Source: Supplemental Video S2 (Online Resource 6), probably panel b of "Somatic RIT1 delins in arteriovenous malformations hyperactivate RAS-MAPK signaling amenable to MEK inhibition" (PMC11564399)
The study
The authors found mosaic RIT1 variants in tissue from three patients with arteriovenous malformations. RIT1 encodes a RAS-like protein. They express human wild-type or variant RIT1 mosaically in the endothelial cells of zebrafish embryos, using Tg(fli1a:Gal4; UAS:RFP) fish injected with UAS:RIT1-P2A-GFP plasmid at the one-cell stage, and examine the tail vessels, mainly the dorsal aorta and caudal vein.

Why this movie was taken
To follow circulating blood in the tail of a living embryo. One green channel is shown, in a single panel. Green is most likely GFP in erythrocytes (LCR:GFP line); the injected plasmid also carries GFP. The companion part used light-sheet imaging of a RIT1-P3-injected embryo; the variant, microscope and age here are not confirmed. The white arrow was added by the authors. The 22 frames carry no clock; the light-sheet interval was 1 s, but it is unsure whether that applies here. Scale bar length is not printed.

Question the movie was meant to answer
What path does blood take through the tail vessels of this embryo?

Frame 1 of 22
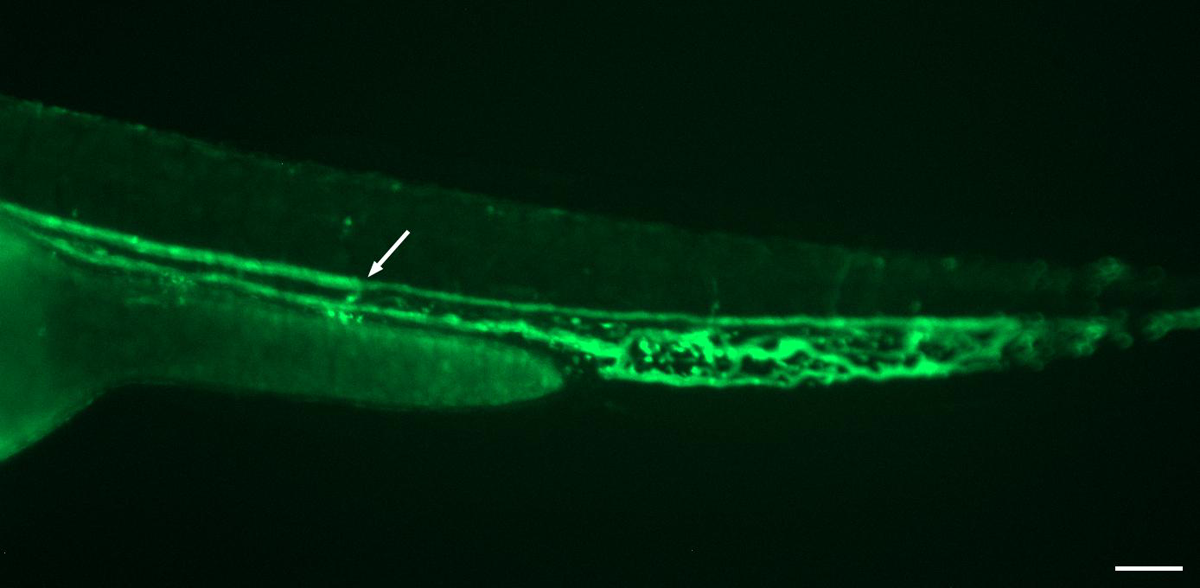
Blood in this embryo's trunk and tail should run a simple loop. The heart drives it tailward through the dorsal aorta beneath the notochord, a smaller share climbs the intersegmental vessels, and most turns back near the tail tip through the caudal vein and its plexus into the posterior cardinal vein above the yolk extension. GFP most likely marks erythrocytes, so filled lumens report where blood goes, although plasmid GFP in endothelium could contribute. The experiment asks whether endothelial cells carrying RIT1 in a mosaic pattern let blood leave this loop. An arteriovenous malformation would join artery to vein directly, bypassing the small vessels; which RIT1 form this embryo carries is not confirmed.

The embryo already has a perfused circuit: aorta and vein form two continuous tracks, and the caudal plexus is a labelled mesh around unlabelled tissue islands. Compact bright spots inside the front of the plexus may be slow or resting blood cells, probably erythroid; blood progenitors also lodge here in normal embryos, but an erythrocyte reporter would probably mark them weakly. Most intersegmental vessels hold little signal, but one above the back of the plexus is faintly filled from root to dorsal edge, with label turning tailward to a bright cell group at the top of its neighbour, so at least one side loop is open. At the arrow, a short signal bridges aorta and vein, and the aorta is about a third narrower beyond it, suggesting a shunt. Signal still continues down the aorta, so any diversion is partial. One frame cannot show flow direction.

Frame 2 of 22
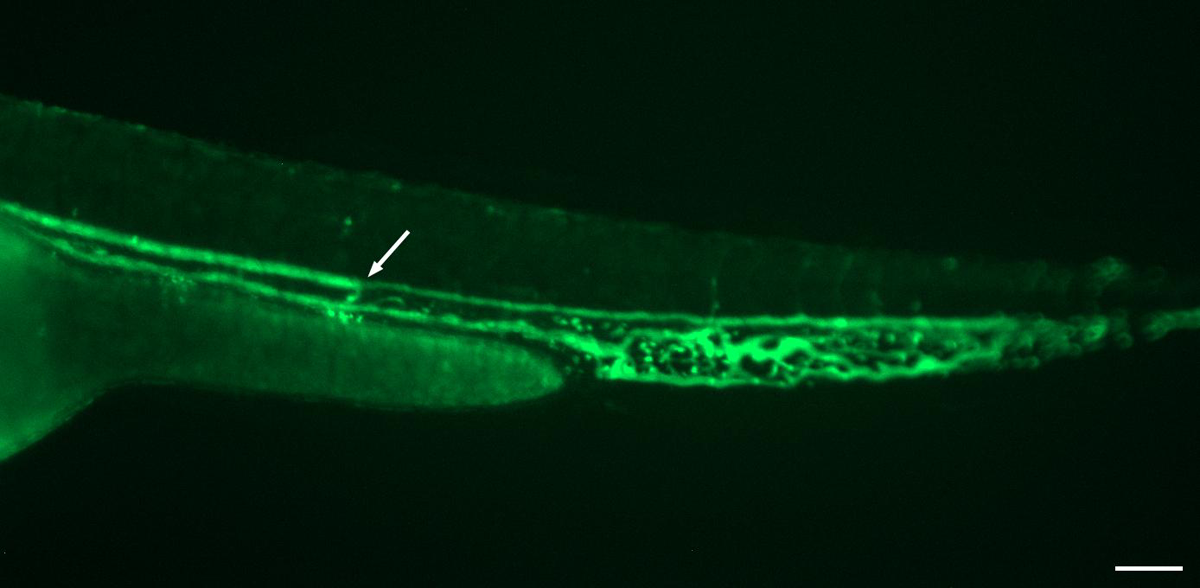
Blood cells are being redistributed through the caudal plexus while the vessel layout holds. The plexus's large central pool broadens and changes outline, the floor at its front end fills more brightly, and the labelled upright link near the back of the mesh weakens. Vessel walls would not usually remodel this way if the frames are seconds apart, so moving erythrocytes are the likelier source of most of this signal, rather than plasmid GFP in endothelium. Cells in branching venous channels probably take different routes with each heartbeat. The compact spots in the front mesh only partly keep their arrangement, so some may be slow-moving rather than lodged.

Cells also seem to be crossing the side loop above the back of the plexus. The bright group at the dorsal end of the tailward vessel is gone, and a compact group now sits low in that same vessel, as if cells had run down it toward the plexus. They cannot be proved to be the same cells.

At the arrow, the bridge and the thinner aorta beyond it both persist, as a continuously filled connection would. The vein just tailward of the bridge looks slightly fainter, perhaps from uneven cell supply. Flow direction through the bridge remains unproven.

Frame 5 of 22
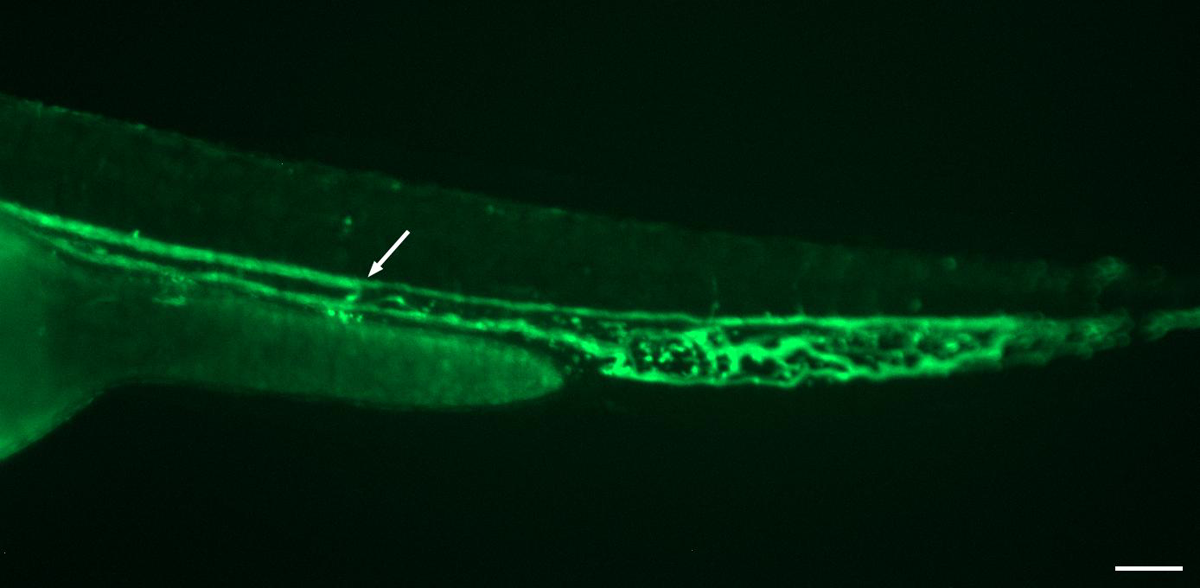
Blood keeps running through a fixed set of channels, with the load in each varying from moment to moment. The main central channel of the caudal plexus narrows and then refills, so its earlier broadening was a passing change in cell supply, not a trend. Its branches toward the ventral vein stay open, and the label-free tissue islands keep their places, as expected of erythrocytes threading a stable venous mesh.

A little blood probably enters the intersegmental vessels too. At one vessel root on the caudal aorta, a short spur of labelled cells lengthens and then shrinks back, while spots in a neighbouring vessel barely move and may be stalled cells or labelled endothelium.

At the arrow, the bridge persists, and the aorta beyond it still carries a thinner, continuous signal. The aorta just before it dims somewhat, so part of the sharp calibre step reflects how many cells fill it. A lasting partial shunt remains the best reading, though its flow direction is still unresolved.

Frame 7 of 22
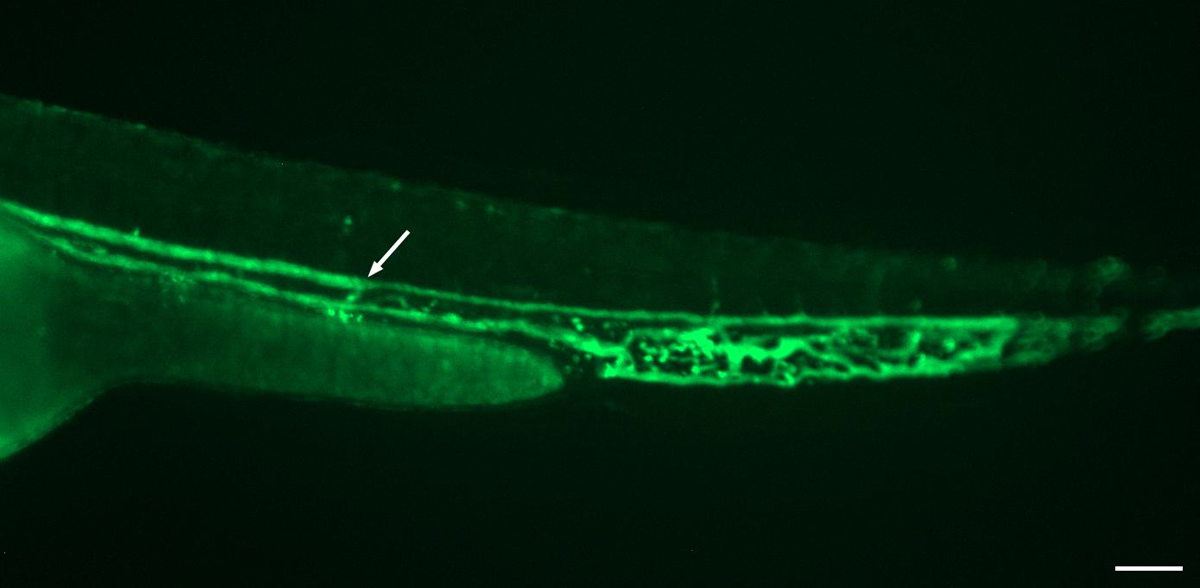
Blood cells intermittently enter the intersegmental vessels above the caudal plexus, so these vessels are open but sparsely used. A faint labelled streak appears in one vessel and is gone by the next frame, when a weaker streak shows in a vessel nearer the tail tip. Such brief streaks fit erythrocytes blurred by their own movement during the exposure. The spots in the vessel nearer the front of the plexus stay put, so they remain better candidates for stalled cells or labelled endothelium.

In the plexus, the central channel swells into a smooth arch, then breaks into an uneven outline, while a short upright branch near the back brightens and stays filled. The weakening of this rear link noted earlier was therefore probably a temporary shortage of cells, not loss of the vessel.

At the arrow, the bridge and the thinner aorta beyond it persist. Blood still reaches the tail, consistent with a partial shunt, but its flow direction remains unproven.

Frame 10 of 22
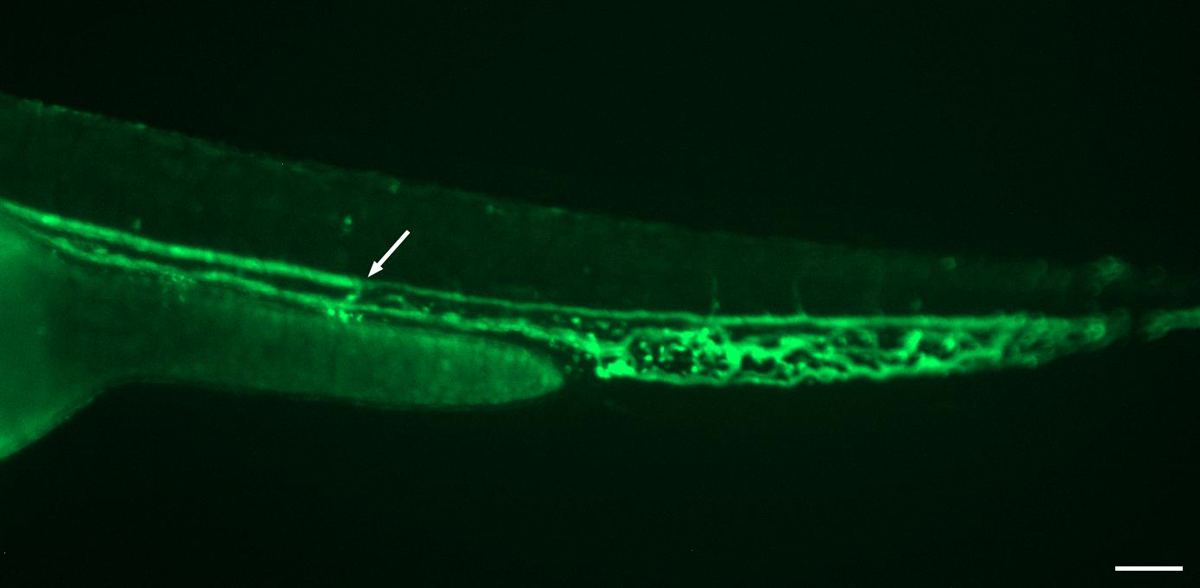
Blood cells probably use the small loops above the aorta as well as the caudal plexus. Near the back of the plexus, two neighbouring intersegmental vessels briefly fill together, with faint signal curving between their upper ends; the front one then clears while its tailward neighbour stays faintly labelled. In zebrafish generally, blood climbs an arterial vessel, crosses a dorsal longitudinal vessel and returns through a venous one [PMC5747476]. The separate streaks noted earlier may therefore belong to one circuit, and this order of clearing fits blood passing tailward through it, though single cells cannot be followed. A spur on the aorta nearer the front lengthens, shortens and lengthens again, fitting intermittent cell entry.

In the plexus, the main central channel thins to a dense clump while a steep branch at its front stands out, then refills to nearly its former outline. This suggests cells are redistributed through lasting channels.

At the arrow, the bridge persists, and the aorta narrows and dims just beyond it. Continued filling of the distal aorta and these side loops still favours a partial shunt over complete diversion.

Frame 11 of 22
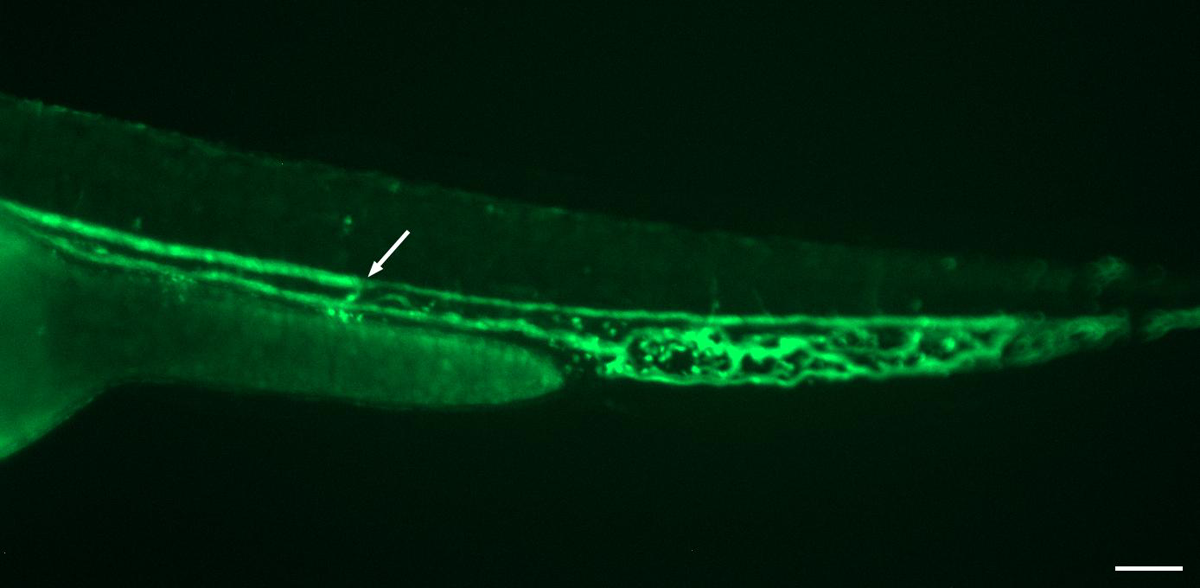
Erythrocytes are being reshuffled at both ends of the caudal plexus while its middle channels hold their load. At the front, the bright pool on the floor shrinks, the adjoining ventral channel fills more evenly, and the label-free gap among the compact spots widens. Most of the spots nevertheless keep their places from the frame before, and several have held the same sites since the start, so this part of the mesh probably holds a mixture of lodged cells and others drifting among them. In the trunk, the spot in the nearby intersegmental vessel stays put, the short streak above the middle of the plexus clears, and a new one rises from the aorta in the vessel just in front of it. Cells thus enter these side vessels by turns.

Toward the tail tip, where blood normally turns from artery to vein, label thins just behind the mesh but strengthens nearer the tip, with little overall change. This is the patchy passage of cells through small turning vessels, not a fall in supply to the tail.

The bridge at the arrow and the thinner aorta beyond it are essentially unchanged.

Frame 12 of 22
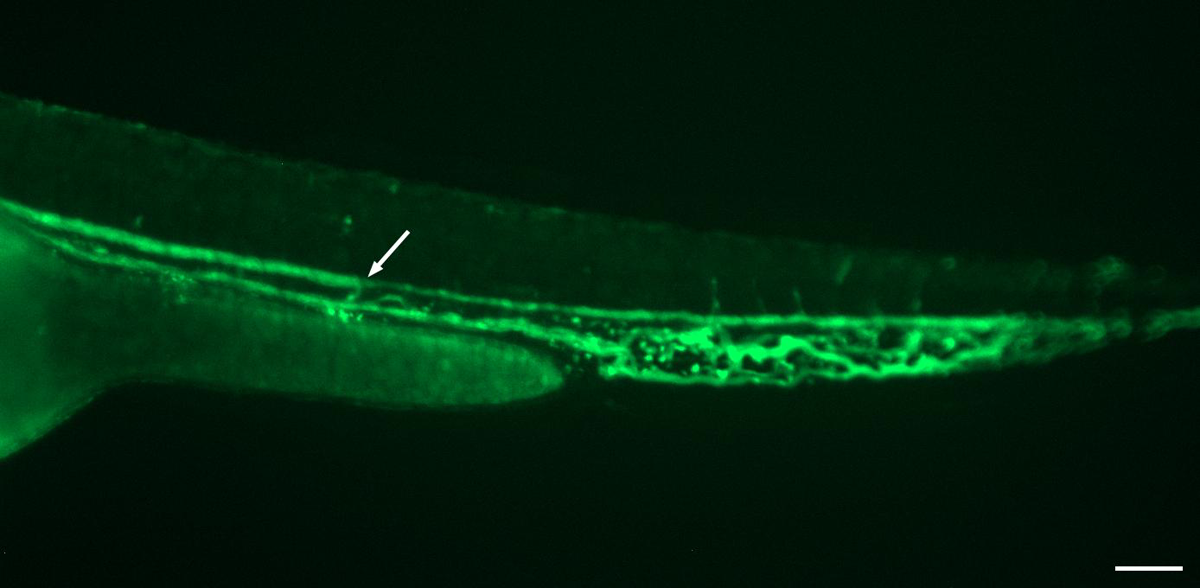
Blood cells now occupy several intersegmental vessels above the caudal plexus at once, so the use of these side branches is patchy in time rather than confined to one vessel. The front spur lengthens, a new one with a brighter tip rises from the aorta nearby, and a streak appears near the tail end of the plexus. Between them, a slanted streak lies high in the trunk, detached from the aorta, as expected of a small group of cells blurred in transit. A shared pulse of aortic flow could load them together, but one frame cannot separate climbing from returning cells.

In the plexus, the central channel and its sloping branch to the ventral vein fill into one smoother route, while the ventral channel farther forward thins. Cells are probably being redistributed among standing channels.

At the arrow, the bridge persists but looks somewhat fainter, while the aorta beyond it stays thin and filled. One such dip does not establish reduced shunting.

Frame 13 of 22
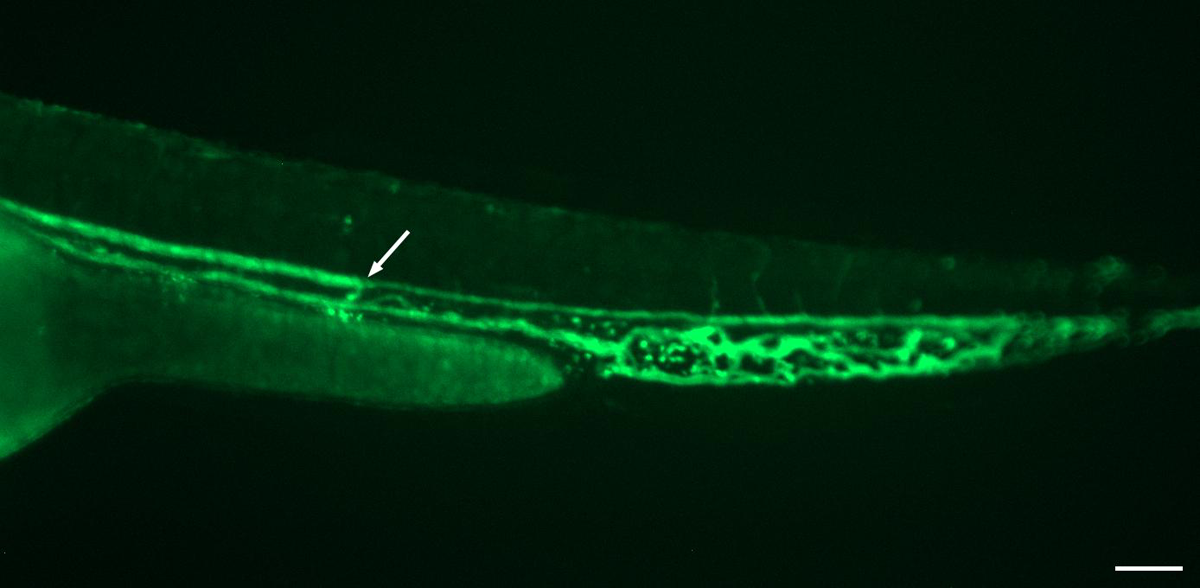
Blood cells now trace nearly the whole length of one intersegmental vessel, which supports the earlier inference that these side branches are open conduits rather than blind spurs. Above the front half of the plexus, a faint labelled line runs from the aorta, bends along the trunk and curves forward near its dorsal edge, where intersegmental vessels normally join the dorsal longitudinal vessel. The bright-tipped spur beside it fades, and the slanted streak nearer the tail becomes longer and dimmer, probably because its cells have spread out or moved on. Direction of travel remains unreadable in these vessels.

In the plexus, the central route spreads: its arch broadens around label-free islands, its sloping branch thins, and the ventral channel below fills again. Some front spots regroup while others hold their sites, fitting a mixture of loosely held and lodged cells.

At the arrow, the bridge regains its brightness together with the aorta feeding it, while the aorta beyond it stays thin. The earlier dip was therefore probably uneven cell supply, and the partial-shunt reading stands.

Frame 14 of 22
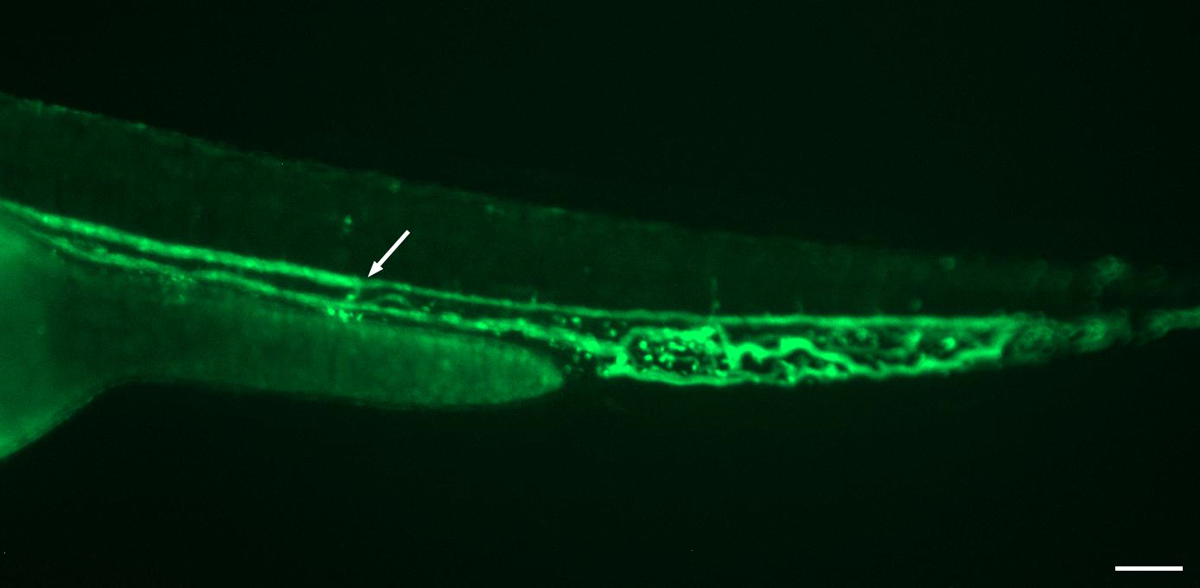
Blood cells leave the intersegmental vessels while the central venous route through the caudal plexus becomes one smooth channel again. The long labelled line above the plexus is gone, leaving a shorter spur at the vessel in front of it, and a small new spur rises from the aorta closer to the bridge. Such quick emptying fits a few cells clearing an open vessel.

In the plexus, the arch and its sloping branch rejoin into one smooth path to the ventral vein, as in frame 12, while the upright rear branch loses much of its load. A steep channel at the front stands out beside a wider label-free area with regrouped spots. Near the tail tip, a filled link still joins aorta to ventral vein, as expected of the normal turn.

At the arrow, the bridge stays filled at about its usual strength. The aorta just beyond it carries more label than in any earlier frame, though it remains narrow, so a larger group of cells has probably just continued tailward past the bridge. That is what a partial shunt allows: artery-side blood can take either path.

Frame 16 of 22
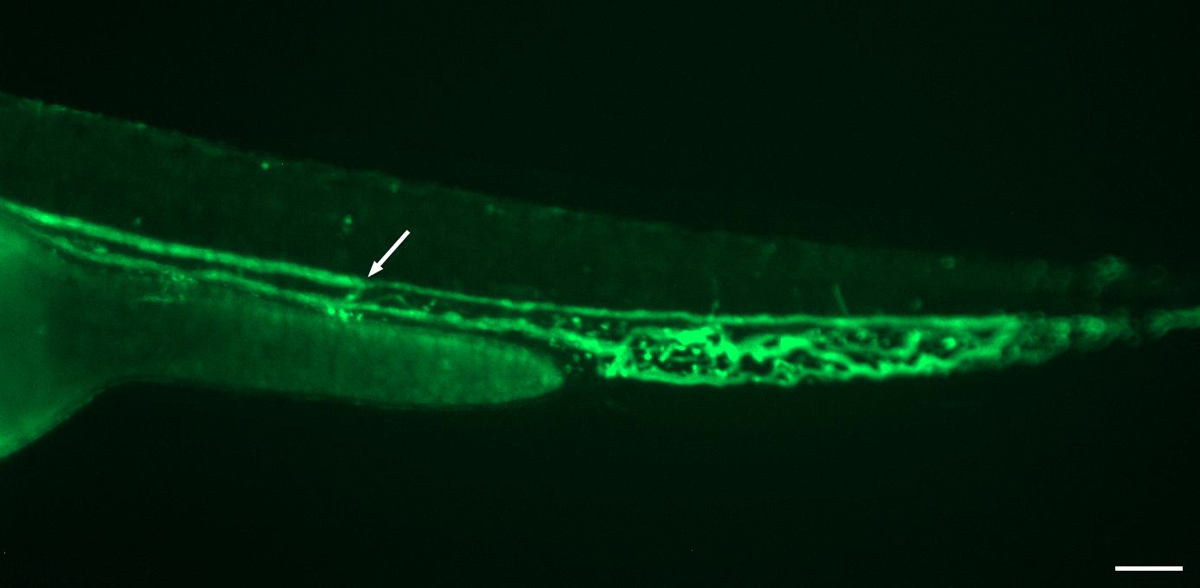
Blood cells briefly outline what is probably a complete side loop above the front of the caudal plexus. Faint label lies along one intersegmental vessel, curves along the dorsal side of the trunk and approaches a slanted row of spots in the next, then fades while weak spots linger. This links the long line and slanted spots into one circuit, although direction is still unresolved there. A brighter streak then fills the root of a vessel nearer the tail, the one that earlier held the slanted streak. Ahead of the arrow, a bright spot appears near the dorsal edge of the trunk where none lay before, probably a blood cell arriving in the dorsal longitudinal vessel. The paired spots below it have not moved since the start, so they are more likely stalled cells or labelled endothelium.

In the plexus, the smooth central route spreads into a broader pool and several narrow parallel paths, while the roof of the front mesh fills and its spots merge into elongated patches. Cells are probably spreading among existing channels.

At the arrow, the bridge and the aorta just ahead of it dim slightly together, as expected if the bridge is filled from the aortic side, though shared supply does not prove direction. The thin distal aorta stays filled.

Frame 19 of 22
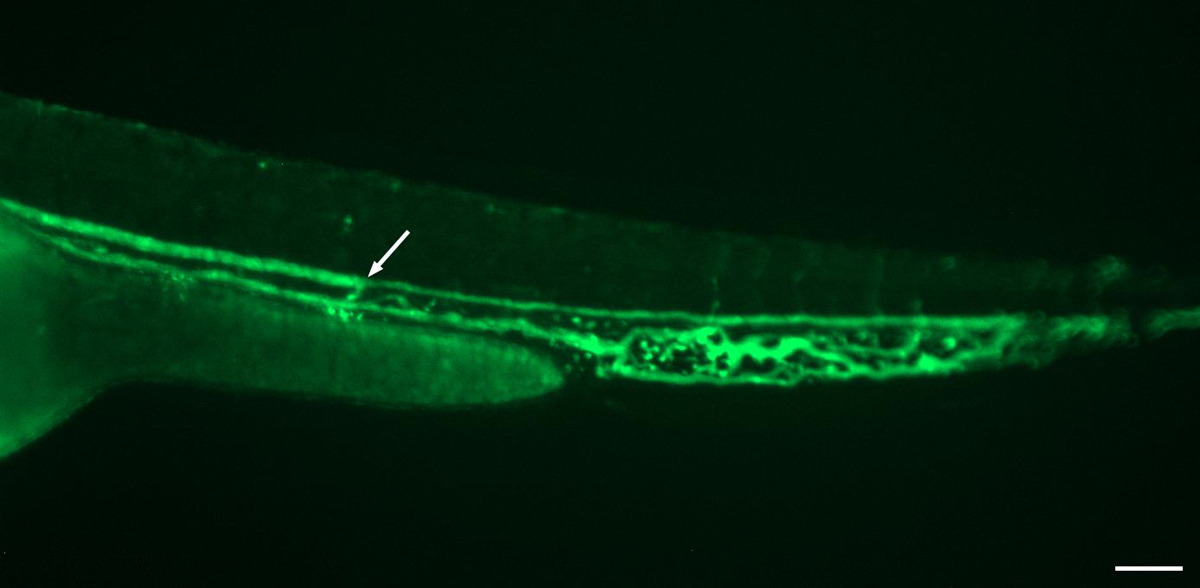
Blood cells probably climb one intersegmental vessel and pass over the top into its neighbours, strengthening the hint of direction in this side loop. The streak at the rear vessel root is next seen in the upper half of that same vessel. Its label then stretches to the dorsal edge and curves both ways along it, while the tailward neighbour fills along its length; at the end the climbing vessel has cleared and that neighbour keeps its label. This order repeats what was seen earlier in the same pair, and fits an arterial vessel feeding a venous one through the dorsal longitudinal vessel, although different cells could have been caught in each frame.

In the plexus, the front spots separate again around a clearer gap and the upright rear branch thins, as expected of continued cell exchange through standing channels.

The cell that arrived near the dorsal edge ahead of the arrow has barely moved since, so it has probably stalled. The bridge now stands out as a continuous link between aorta and vein, and the aorta beyond stays thin but filled, still favouring a partial shunt.

